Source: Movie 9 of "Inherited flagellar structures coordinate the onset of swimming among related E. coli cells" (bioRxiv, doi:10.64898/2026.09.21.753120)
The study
The authors grow E. coli K-12 MG1655 in a mother machine (narrow dead-end trenches fed by flowing medium) and follow flagellar gene expression and swimming over many generations.

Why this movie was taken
It shows the ΔflgM mutant, which lacks FlgM, an anti-sigma factor that binds the sigma factor FliA. The same field is shown in three grayscale panels. Top: PrpsL-mKate2, a constitutive marker of all cells. Middle: PclassIII-mVenus, a reporter of Class III (FliA-dependent) promoter activity. Bottom: PclassII-sCFP3A, a reporter of Class II promoter activity (fliA promoter). Each vertical column is one trench. The caption says the trenches have traps, side ports whose flow is meant to hold swimming cells in place. Conditioned medium (filtered from a growing culture) replaces fresh medium at 0 min. The printed clock runs from −231 to 1065 min, about 3 min per frame; 37 °C. Scale bar 5 µm according to the caption.

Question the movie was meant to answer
Without FlgM, when and in which cells are the Class II and Class III reporters active, and how does this relate to swimming?

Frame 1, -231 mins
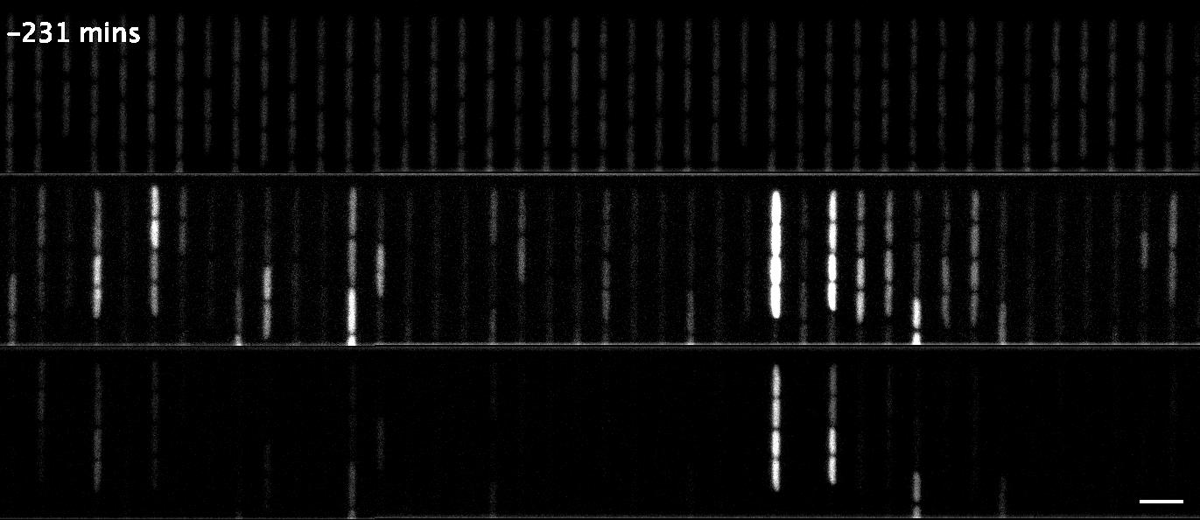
Each trench holds a lineage of *E. coli* growing and dividing in single file, so neighbours are usually close relatives. In known flagellar regulation, FlhDC switches on Class II genes, including those for the hook-basal body, FliA and FlgM. FlgM holds FliA inactive until the finished basal body exports FlgM, and the freed FliA then drives Class III genes for filament, motor and chemotaxis proteins. Deleting FlgM removes that checkpoint, so FliA could act as soon as it is made. The experiment asks whether Class III activity then loses its dependence on strong Class II activity, and how conditioned medium changes this and swimming.

In fresh medium, PrpsL-mKate2 is similar in all cells, yet flagellar expression is patchy. Most cells are dim for Class II, while the files in two separate trenches, and an outlet cell in a third, are intense for both reporters. Class III is more widespread: several lineages show clear mVenus with almost no sCFP3A. That fits low FliA acting unopposed, but stable mVenus left from an earlier pulse, or differing reporter sensitivity, could look the same. Within some trenches bright and dim cells adjoin, suggesting expression changed within a few generations. The cells sit in ordered files, though a single frame cannot show whether any swim.

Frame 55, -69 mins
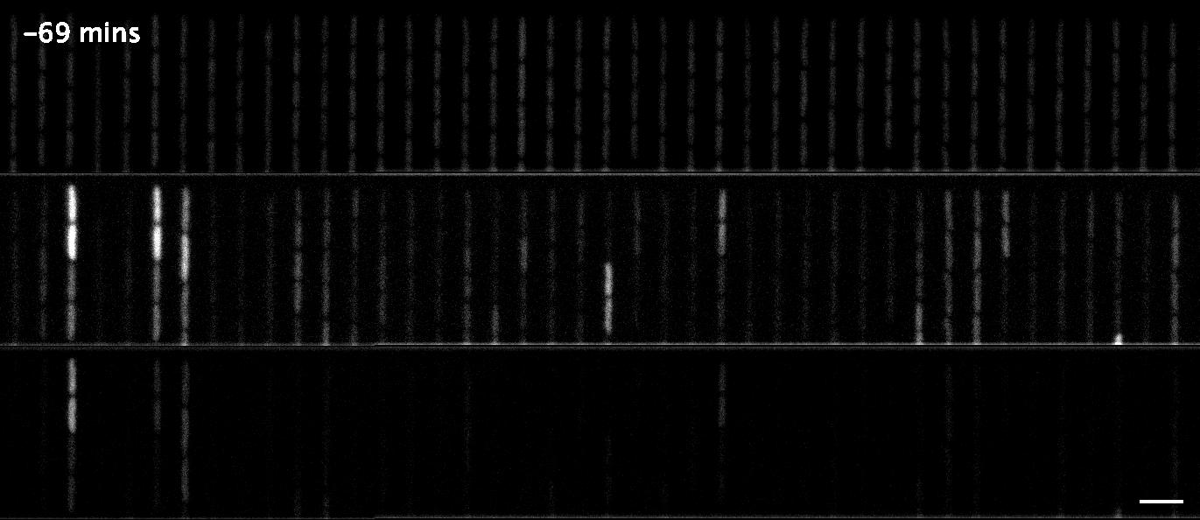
In steady fresh medium, flagellar genes fire in transient pulses that switch on and off lineage by lineage. The two lineages that were intense for both reporters fade gradually to near background by about −96 min, while PrpsL-mKate2 stays steady. The loss, shared by all cells in a trench, is what stable fluorescent protein would do when its promoter shuts off and growth dilutes it over several generations.

Other lineages fire independently. One trench that was dim at −96 min now holds two adjacent cells, probably sisters, bright for both reporters, so a pulse builds within about a generation. A nearby lineage has kept brightening in Class III since −96 min with only weak sCFP3A. Because this signal is rising, leftover mVenus cannot explain it; low Class II output probably makes enough unrestrained FliA, although differing reporter sensitivity remains possible.

Files mostly stay orderly, with no clear swimming. A few files that are dim for both reporters still drop their outer cells abruptly; one shrinks from about 12 to 6 µm within 3 min near −129 min. Flow or weak packing can therefore remove cells without flagellar expression, though rarely and without touching the closed-end cells.

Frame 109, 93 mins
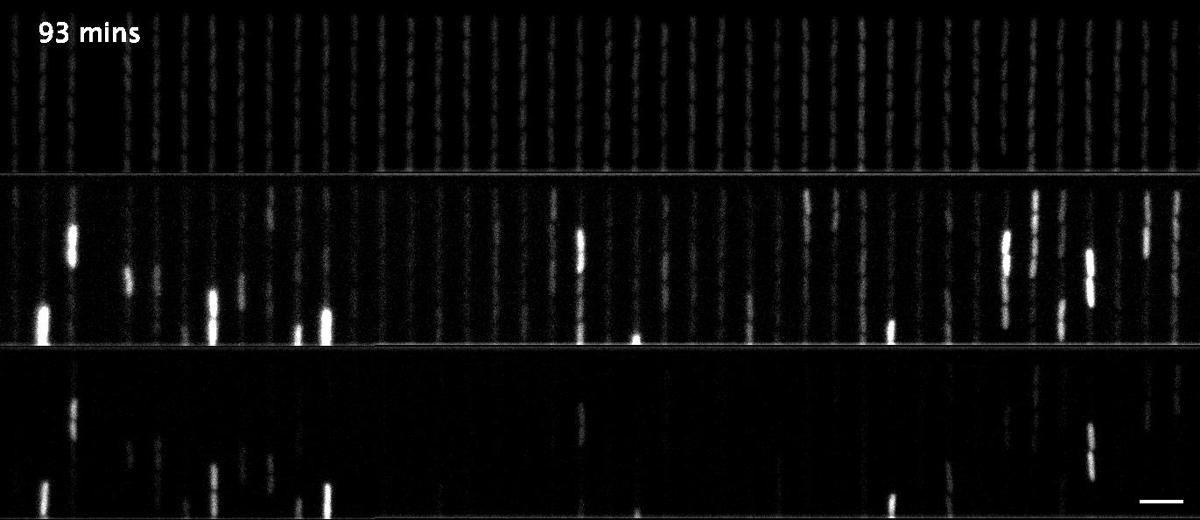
After the switch to conditioned medium, flagellar pulses become stronger in Class II, though they still fire in only some cells. At 12 min several lineages are bright for Class III with faint sCFP3A. Some were already rising before 0 min, so these pulses cannot be credited to the new medium. Most of them then fade, and at 66 min only a few cells show moderate sCFP3A. By 93 min single cells and probable sister pairs in several trenches show strong sCFP3A along with intense mVenus. One long-bright lineage had faded along its whole file by 66 min, yet holds a bright pair 27 min later, so a pulse can build quickly.

Conditioned medium probably raises FlhDC activity, perhaps through nutrient depletion, but chance clustering of pulses is possible. Other cells still pair strong Class III with weak Class II, consistent with unrestrained FliA. PrpsL-mKate2 does not rise in parallel, arguing against a general expression increase.

One trench loses its last cells at about −51 min, still in fresh medium and with both reporters near background, so neither the conditioned medium nor flagellar expression explains that loss. The other trenches keep ordered files, without clear swimming.

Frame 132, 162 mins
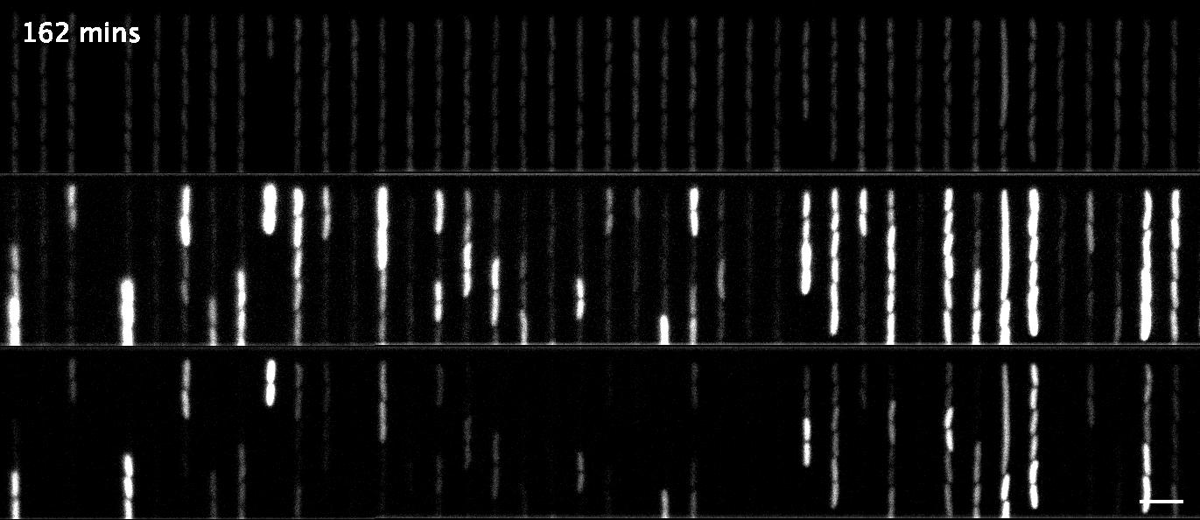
Flagellar activation has spread through the population in conditioned medium: by 162 min, far more lineages express Class III, and several whole files glow from closed end to outlet. This makes chance clustering less likely; the medium probably raises FlhDC activity. Cells still choose individually, as some files stay dim. PrpsL-mKate2 remains broadly even, apart from one long, undivided cell that is brighter for it as well as for both flagellar reporters. A faint cell at 117 min becomes an intense pair by 150 min in both reporters. Growth carries some bright cells out, but activation in cells at the closed end seeds whole files.

Class III stays broad where sCFP3A is strong in only a few cells, consistent with FliA acting without FlgM, although stable mVenus and reporter sensitivity also contribute.

Order is starting to break down. One strongly expressing trench loses all but its innermost cells between 147 and 150 min, and another loses its outer cells by 162 min. Abrupt loss suggests motility, but flushing is possible; no swimming is resolved.

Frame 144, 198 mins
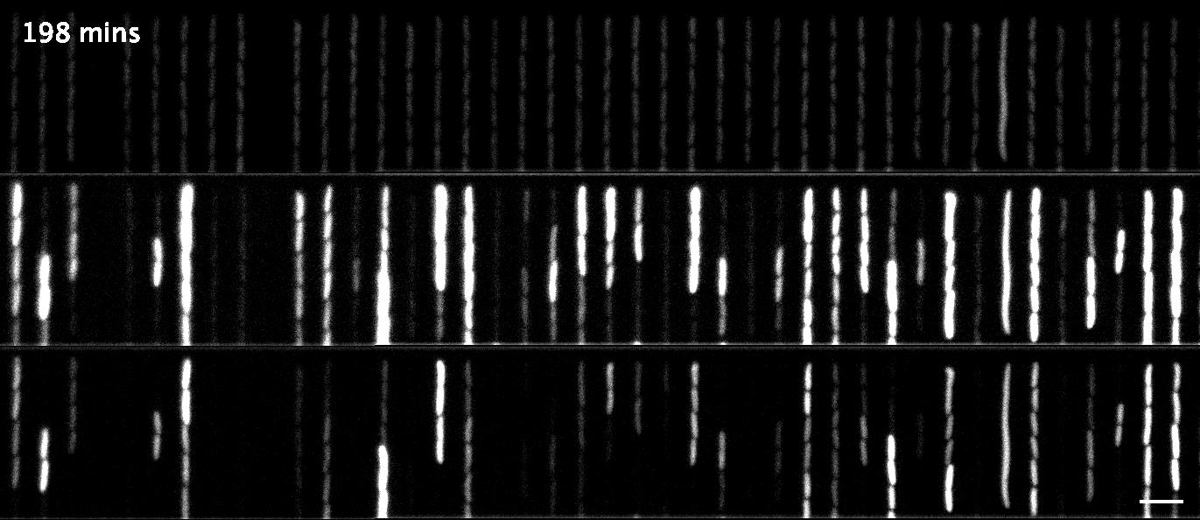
Flagellar genes keep switching on in new lineages, and the pulses now build in Class II and Class III almost together. One dim trench shows faint mVenus in neighbouring cells at 168 min, sCFP3A by 174 min, and an intense pair in both by 198 min. Another goes from background to a bright pair between about 186 and 198 min. Without FlgM, new FliA can probably act at once, though reporter maturation and sensitivity limit the timing. Bright older cells are pushed out of some files, leaving dim relatives behind, so the population stays mixed.

The strongly expressing trench already stripped to its innermost pair loses one cell by 168 min and the other by 174 min. Departure from the closed end makes swimming more likely than passive flushing, but no trajectory is resolved. A third expressing file abruptly loses outer cells around 174 min, then regrows. Many equally bright lineages stay put, so high expression alone does not predict escape. One expressing cell remains unusually long, suggesting delayed division.

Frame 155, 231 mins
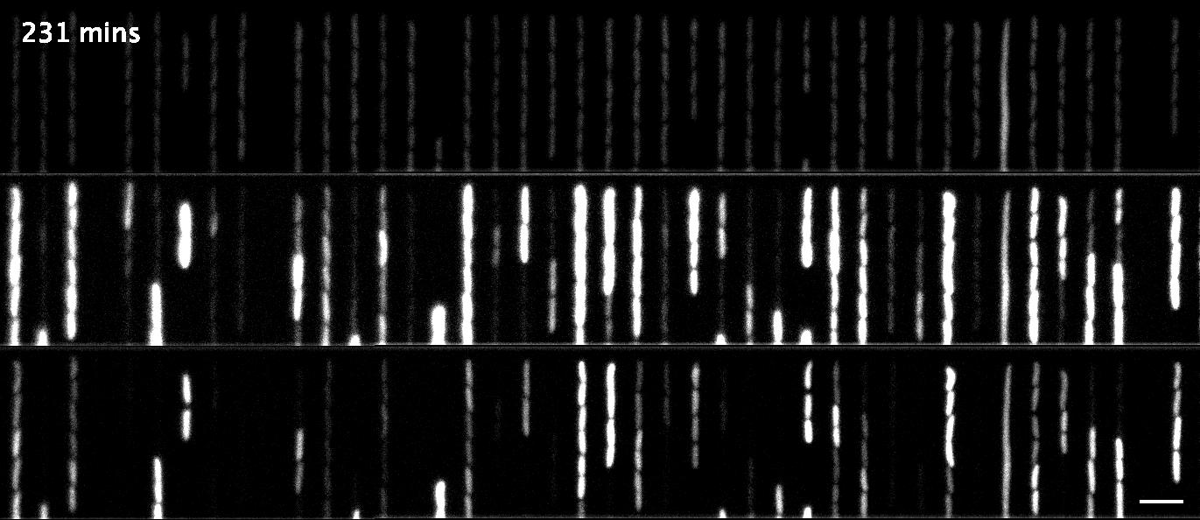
Some strongly expressing cells are now very probably swimming. One file bright for both reporters opens gaps between its cells at 204 min and keeps only its innermost cell by 207 min. That cell's lineage, now a pair, slips 1–2 µm off the closed end at 231 min. A second strong expresser loses its outer cells between 216 and 219 min, and its surviving pair then crosses about 13 µm from the closed end almost to the outlet between 228 and 231 min. No cells lie behind either pair to push it, so this is the movie's best evidence yet for motility, although passive drift remains possible. A third bright file slides outward and is gone by 210 min.

Growth, by contrast, carries other bright pairs out gradually, with dim relatives behind them. Several equally intense files stay packed, so motility probably also requires finished, rotating flagella.

New pulses continue: one long-bright Class III lineage only now gains strong sCFP3A, while another turns on mVenus with almost none. This again fits FliA acting without FlgM at low Class II output.

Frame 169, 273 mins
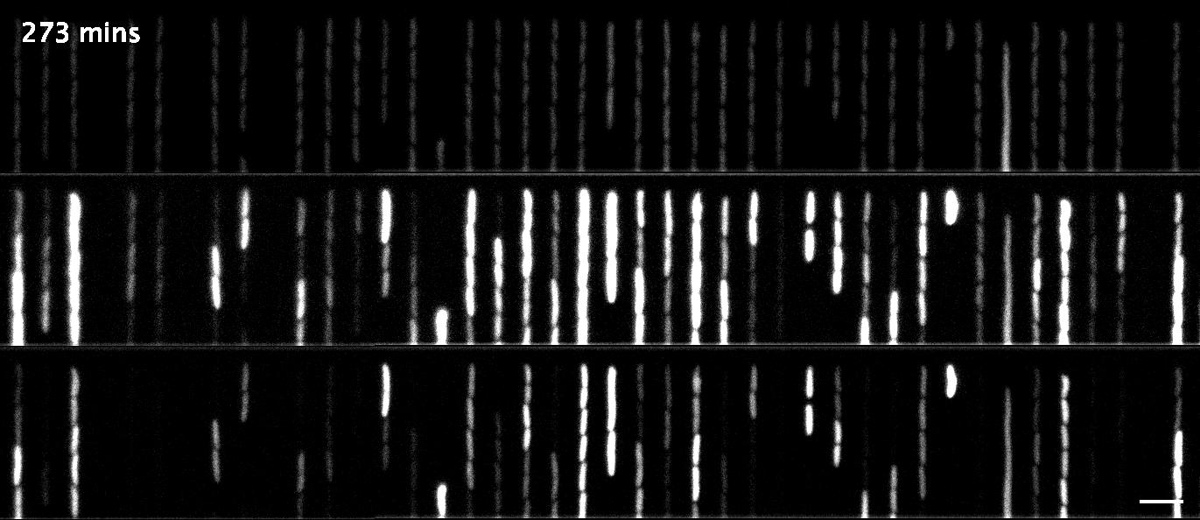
Strongly expressing files keep shedding cells abruptly, which adds weight to motility. One file, intense for both reporters, opens a gap behind its innermost cell at 246 min and keeps only that cell by 249 min. The cell grows and divides by 267 min; at 270 min one daughter is near the outlet, about 10 µm from its sister, and by 273 min it has gone. Growth cannot carry a cell that far in 3 min, so it probably swam, though passive flushing remains possible. Another file drops to its innermost cell by 237 min, but the pair it later forms stays put. The pair that had slipped off its closed end shifts back and forth by 1–2 µm, touches the closed end again at 243–246 min and is gone by 249 min. A bright remnant stays fixed near one outlet throughout, perhaps held by the trap or simply stuck.

New pulses replace the lost expressers. Two dim trenches build bright mVenus and weaker sCFP3A at their closed ends within about 15–20 min. Elsewhere, growth carries bright cells out and leaves dim relatives. Several intense files stay packed, so expression still does not guarantee departure.

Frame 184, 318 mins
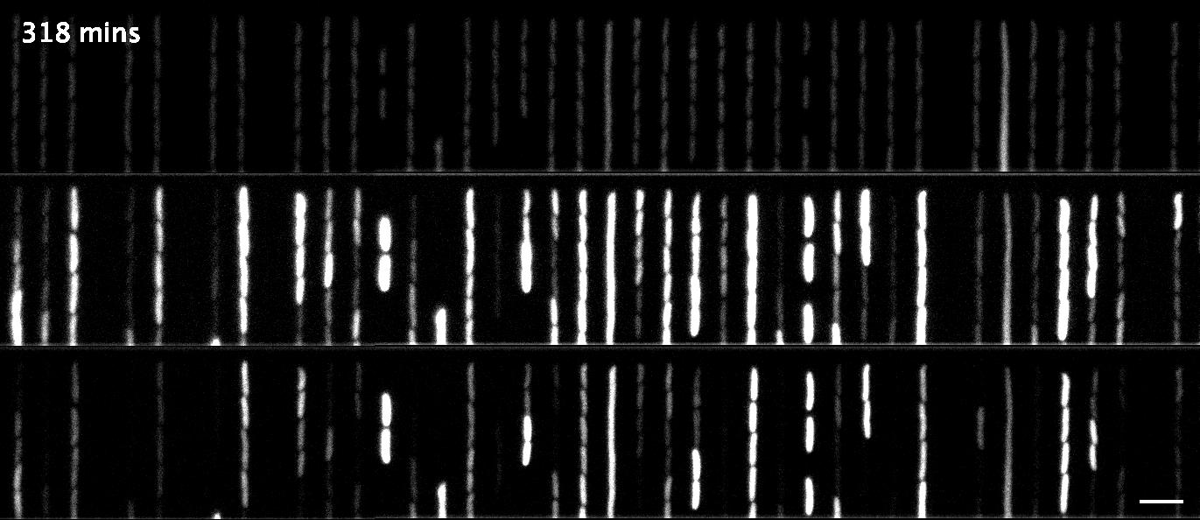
Strongly expressing cells now swim visibly within their trench. In one file intense for both reporters, the cells rearrange in almost every frame from 297 min. The innermost cells lie 4 µm off the closed end at 303 min and back against it at 306 min; gaps between cells open at 303, 306 and 309 min and close by 312 min, and three separated cells stand there at 318 min. Growth only spreads a file apart, and steady flow pushes one way, so repeated closing of gaps and returns inward mean the cells almost certainly move themselves, although fluctuating flow could contribute.

In another trench, an intense lineage leaves the closed end by 294 min, is down to one cell about 5 µm out at 303 min, returns to within 2 µm of the closed end at 306 min, and is gone by 309 min. Another bright file is reduced to two separated cells by 318 min.

New pulses continue. One closed-end lineage is bright for Class III by 288 min while sCFP3A is still faint, then becomes strong in both by about 303 min. Another builds clear mVenus with very little sCFP3A, again consistent with unrestrained FliA. Some bright lineages grow to fill their trenches and stay packed, so high expression still does not guarantee escape. In other trenches, growth pushes bright cells out, leaving dim relatives.

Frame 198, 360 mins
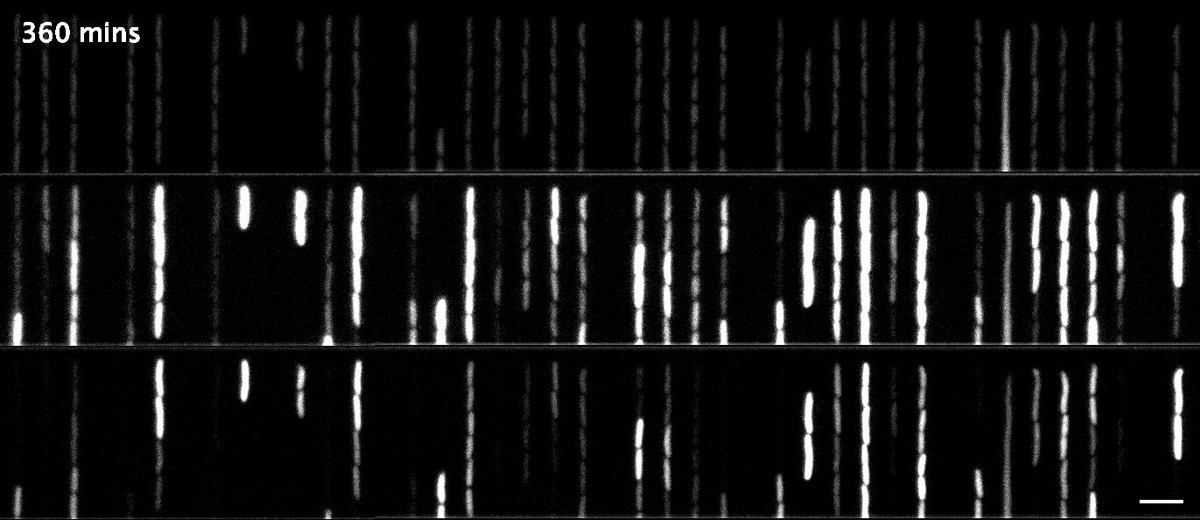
Motility now empties trenches that had looked securely packed. One file intense for both reporters opens a gap by 324 min and has lost every cell by 333 min. Two others keep filled trenches until 345 and 354 min, then drop within 6–9 min to their innermost cells. Earlier packed files may therefore have been cells not yet swimming, probably still assembling flagella, although flushing remains possible. The best swimming evidence is one pair's ancestor: it sits mid-trench at 333 min, is back near the closed end as two separated cells by 339 min, and moves outward again by 354 min. A long undivided expresser also slides out between 339 and 354 min, so failed division does not prevent exit.

Replacement pulses build. One lineage already bright for Class III gains intense sCFP3A in its innermost cells between 339 and 360 min. Another closed-end lineage shows clear mVenus with almost no sCFP3A, consistent with unrestrained FliA. PrpsL-mKate2 does not track these pulses.

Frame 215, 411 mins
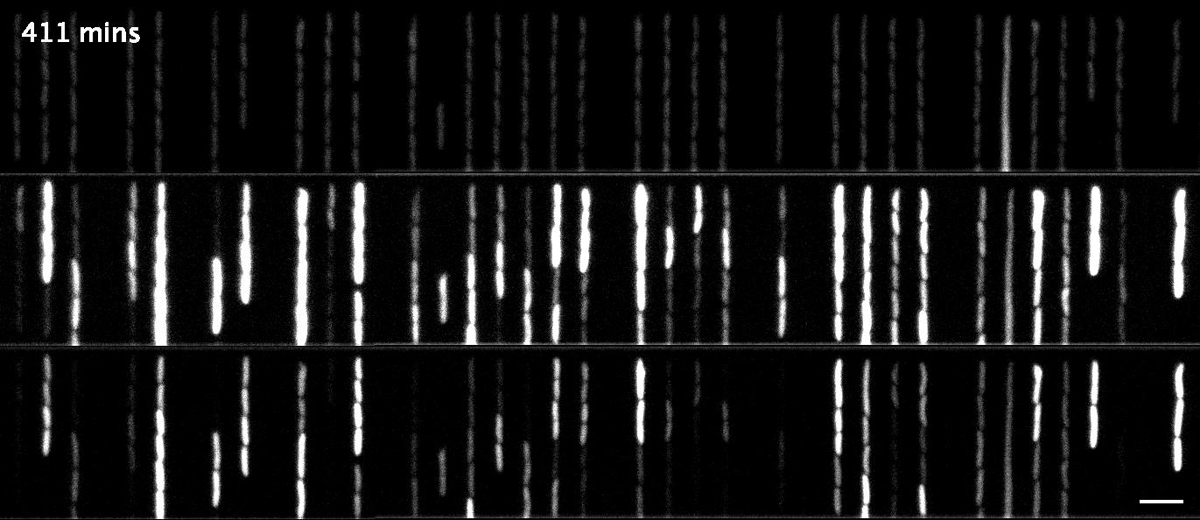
Swimming and growth pull the expressing lineages in opposite directions. The pair that had moved back and forth grows into a file, but its innermost cell shifts toward the closed end and opens a gap behind it by 387 min. The file sits slightly outward again at 402 min, and every cell is gone by 411 min. That loosening before total loss supports motility, though flow could help. Three other files bright for both reporters lose outer cells by 369–387 min, then partly or fully regrow.

Flagellar expression does not visibly stop growth: an expressing remnant nearly triples its file length in 51 min, roughly a 33-min doubling.

Pulses also end and restart. One packed file fades in both reporters, consistent with dilution after shutoff. In another, an older bright pair is pushed out while relatives at the closed end start a new pulse, mVenus leading sCFP3A. One lineage gains clear mVenus with almost no sCFP3A, again fitting unrestrained FliA.

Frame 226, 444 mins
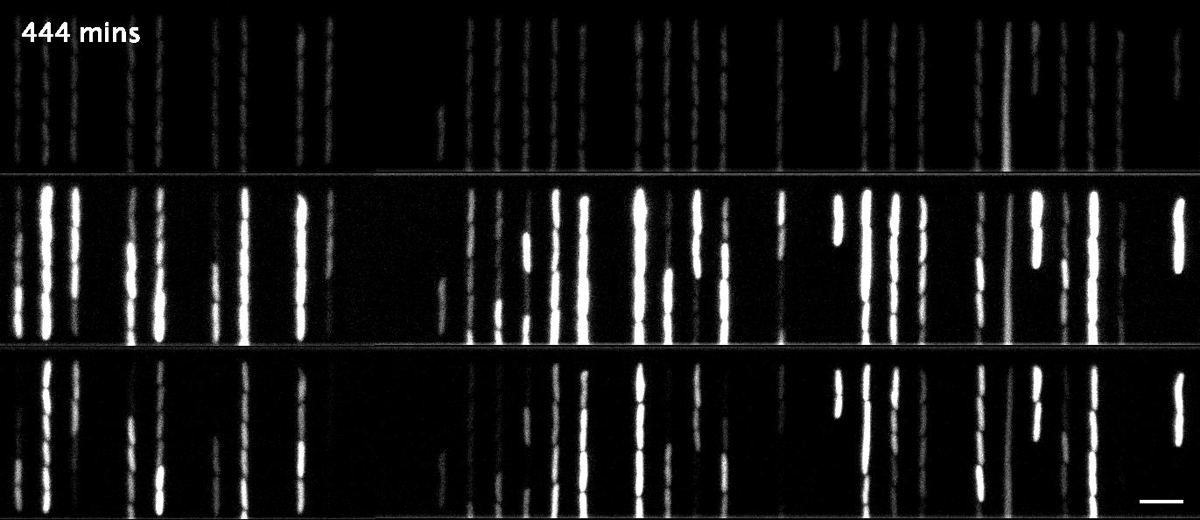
Growing files continue to reload trenches that strongly expressing cells then empty. One file bright for both reporters drops to its inner cells by 417 min, regrows to fill much of its trench by 438 min, and is gone by 444 min. Two packed expressers lose their outer cells, keeping 7–9 µm of file, about half the trench, at the closed end; one drops between 435 and 438 min and the other between 441 and 444 min. These losses again favour motility over growth, though flushing remains possible. Departure is not limited to intense Class II expressers: a packed lineage with moderate mVenus and barely visible sCFP3A loses all but one outlet cell between 426 and 429 min. Unrestrained FliA could permit this, but detachment or lysis could too.

Pulses remain cell-specific. A mid-file cell becomes intense for mVenus between 432 and 438 min, while sCFP3A is still weak and its neighbours stay dim. Elsewhere, two closed-end lineages gain mVenus ahead of sCFP3A, while a formerly saturated file fades from its closed end, as dilution after shutoff would predict.

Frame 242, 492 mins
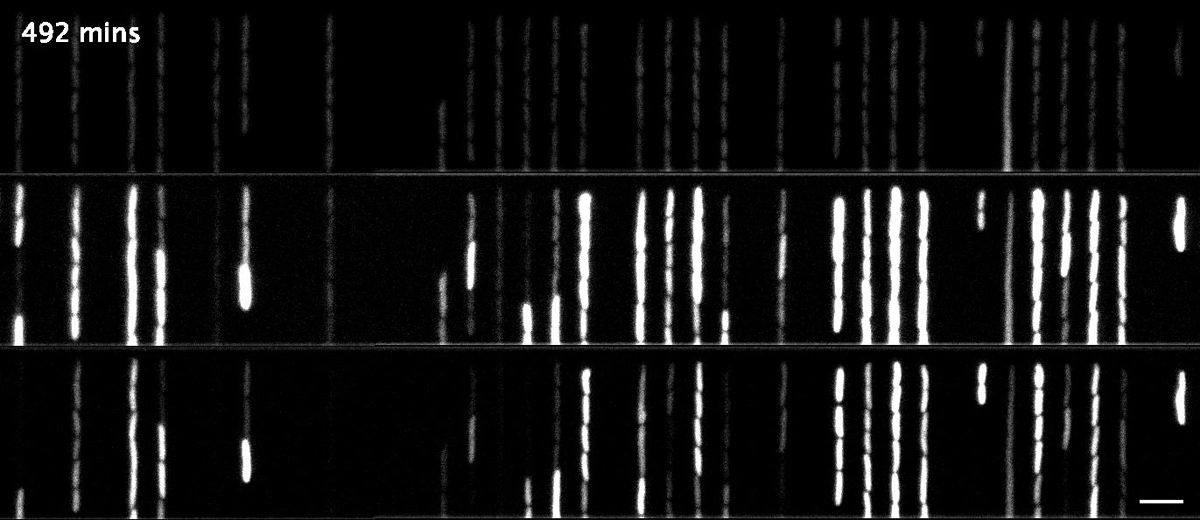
Sustained promoter activity and cell loss now occur side by side. One closed-end pair grows about 2.7-fold in 48 min, again roughly a 34-min doubling, and every cell in the resulting file stays intense for both reporters. Dilution alone should have dimmed them, so synthesis probably keeps pace, although display saturation could hide a partial fall. Elsewhere, one strong file fades in sCFP3A, as expected once its pulse ends.

Two packed expressers empty. In one, the innermost cell separates by 459 min and all cells are gone by 468 min. The other has left the closed end by 459 min and is also gone by 468 min. With no cells behind to push it, motility or flow must move it. A third retains only an innermost cell, bright in sCFP3A, by 477 min.

A closed-end lineage turns on intense mVenus with almost no sCFP3A, again supporting unrestrained FliA. In one mid-file pair, sCFP3A surges while inner relatives dim, so even close kin diverge.

